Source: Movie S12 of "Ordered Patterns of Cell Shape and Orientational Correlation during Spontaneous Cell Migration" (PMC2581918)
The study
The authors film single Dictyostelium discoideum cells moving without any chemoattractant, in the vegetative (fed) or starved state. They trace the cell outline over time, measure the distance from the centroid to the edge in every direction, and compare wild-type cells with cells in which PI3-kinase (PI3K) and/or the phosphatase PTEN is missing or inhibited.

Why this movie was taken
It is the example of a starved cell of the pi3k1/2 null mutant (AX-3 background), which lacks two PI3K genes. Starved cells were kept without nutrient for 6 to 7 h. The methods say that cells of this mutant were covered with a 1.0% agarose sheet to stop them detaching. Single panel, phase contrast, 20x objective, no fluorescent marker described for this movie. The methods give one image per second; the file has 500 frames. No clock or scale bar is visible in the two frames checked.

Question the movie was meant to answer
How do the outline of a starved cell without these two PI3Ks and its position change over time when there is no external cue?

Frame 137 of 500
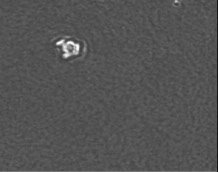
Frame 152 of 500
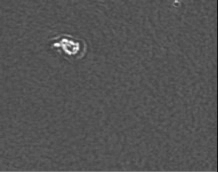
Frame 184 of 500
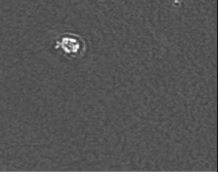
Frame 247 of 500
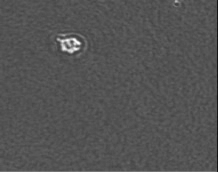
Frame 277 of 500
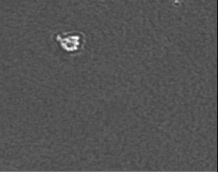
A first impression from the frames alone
Arms regrow at one end even after the outline has been smoothed by full rounding. Seen: after the cell rounds at about 109 s, long arms grow at about 120-180, 240-285, 288-315, 390-414 and 455-500 s, all from the same side. Smooth oval or compact stages separate most of them (200-243, 317, 414-443), so most arms are not splits of a surviving pseudopod; the 288 s arm beside its predecessor is the exception. Established: pseudopods often arise near recent ones. Inference: a site that survives complete loss of visible shape needs a store. It could be a cortical patch (Ras, actin or myosin state), a fixed organelle axis, a local substrate or agarose feature, or chance. The body hardly turns or travels, so cell memory and substrate memory cannot be separated here.

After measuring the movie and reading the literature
Long arms regrow on one side after rounding
In one nearly stationary amoeba lacking two PI3-kinase genes, all five of its longest arms after frame 109 came from the same side even though its outline became a compact oval between most of them, but when shorter bumps are counted the pattern is not distinguishable from chance, so a memory of the site is not shown.

A starved Dictyostelium cell lacking PI3K1 and PI3K2, under agarose, was said to regrow long arms from one end after its outline had been smoothed.

The events are there. After frame 109, 5 of 5 arms longer than 5 px of excess radius start on the left, at 132-182 degrees; one late bump at the bottom also just reaches that height. Three gaps separate the arms. In two the outline is a compact oval (345-387, 413-445); in the third a small lower-left point persists, and left stubs appear at 320-336. Before the first rounding the long arm was on the right, so the preference was not inherited across it.

The inference of a memory does not pass the test the first reader named. With short bumps counted and a likely horizontal stretch corrected, directions are consistent with uniform: p = 0.71 at 2.5 px and 0.12 at 3 px, and borderline, 0.049, at 4 px. A choice between two ends of an oval gives 0.125. The 0.003 for four selected starts uses uncorrected angles and was chosen after seeing the pattern. In favour, successive events are closer than in shuffled order (p 0.004-0.083), but pieces of one arm inflate that. Of three comparable agarose-covered movies, none repeats it; the two wild-type movies opened do not round.

A caution for other users: all four overlay movies share a horizontal shape axis, largely removed by compressing width to 0.8, with weak support from a debris ring. A file stretch is the likely but inferred cause. It does not explain left over right here: corrected counts at 4 px are four left, one up, one down, none right.

The source paper calls the dynamics random and reports no repeated site. Its pi3k1/2-null data are averages: Fig 6, S3 and S4. Fig 4 has no panel for this mutant, and S4 shows centroid velocity correlation below 0.1 by about 50 s.

The nearest work, PMC7877599, describes a positional memory of tens of seconds and a polarity memory of about two minutes, with positional bias normal in PI3K mutants. Pauses of about 50-80 s fit the longer one. That is sufficient but untested here: no Ras, actin or centrosome reporter was imaged, and the cell barely moves, so cell and substrate cannot be separated.

Verdict: a real sequence in one cell, either an ordinary case of known pseudopod memory or chance. What remains new is an anecdote, useful only as a reason to score many stationary cells.

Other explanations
1. Chance (about 40%). For: p = 0.71 and 0.12 with short bumps counted; two-end null 0.125. Against: all 5 longest arms are on one side; p = 0.049 at 4 px.
2. Substrate or agarose feature (about 10%). For: two arms return to nearly the same image point; agarose covers the cell. Against: no visible mark in the mean or deviation images. Not separable, since the body hardly moves.
3. File stretch or phase artefact (about 5% as a full account). For: the four overlay movies share a horizontal shape axis (169-7 deg); compressing width to 0.8 cuts the second harmonic from 0.11-0.23 to 0.04-0.09; a debris ring fits best at 1.25 width/height, but weakly (R2 0.43 against 0.38). The stretch is an inference; agarose or optics could also do it. The halo is stronger on the right. Against as a full account: after correction this movie still gives R0 U1 L4 D1 at 4 px, and bright long right arms are seen at frames 1-92.
4. Arm never fully lost (thin, out of focus). For: the residual point at 201-236. Against: nothing visible at 345-387 and 413-445; 20x phase cannot exclude it.
5. Pressure blebs under agarose: untestable without actin.

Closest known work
PMC7877599 (passages opened), the nearest: Dictyostelium keeps a local memory of pseudopod position (about 28 s, then half-time about 15 s) and a global polarity memory (about 2 min); positional bias normal in PI3K mutants. Same: new arms return to earlier sites. Differs: scored mainly from splitting pseudopods in moving cells. Left as new: only the anecdote of one stationary agarose-covered cell that looks round between arms.
PMC3310873 (passages opened): model of recently active cortex being more excitable; same idea as a cortical store, but for zig-zag movement.
PMC2668753 (passages opened): de novo pseudopodia nearly random in direction; pi3k1/2-null similar to wild type in split and de novo frequency.
PMC7465517 (passages opened): review of pseudopod memory.
Seen as abstracts only: PMC5532237 and PMC3199247, PMC7007555.

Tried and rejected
Spliced frames and drift: absent. Tracing-code bias: rejected, the axis turns with the image. Right arms invisible: rejected by frames 1-92. Stretch as the whole cause of left over right: rejected. Site inherited from before rounding: rejected, the long arm was then on the right. One-sidedness of all protrusions: rejected. My first-pass reliance on p = 0.003: withdrawn as the main evidence; it uses only selected long arms and uncorrected angles.

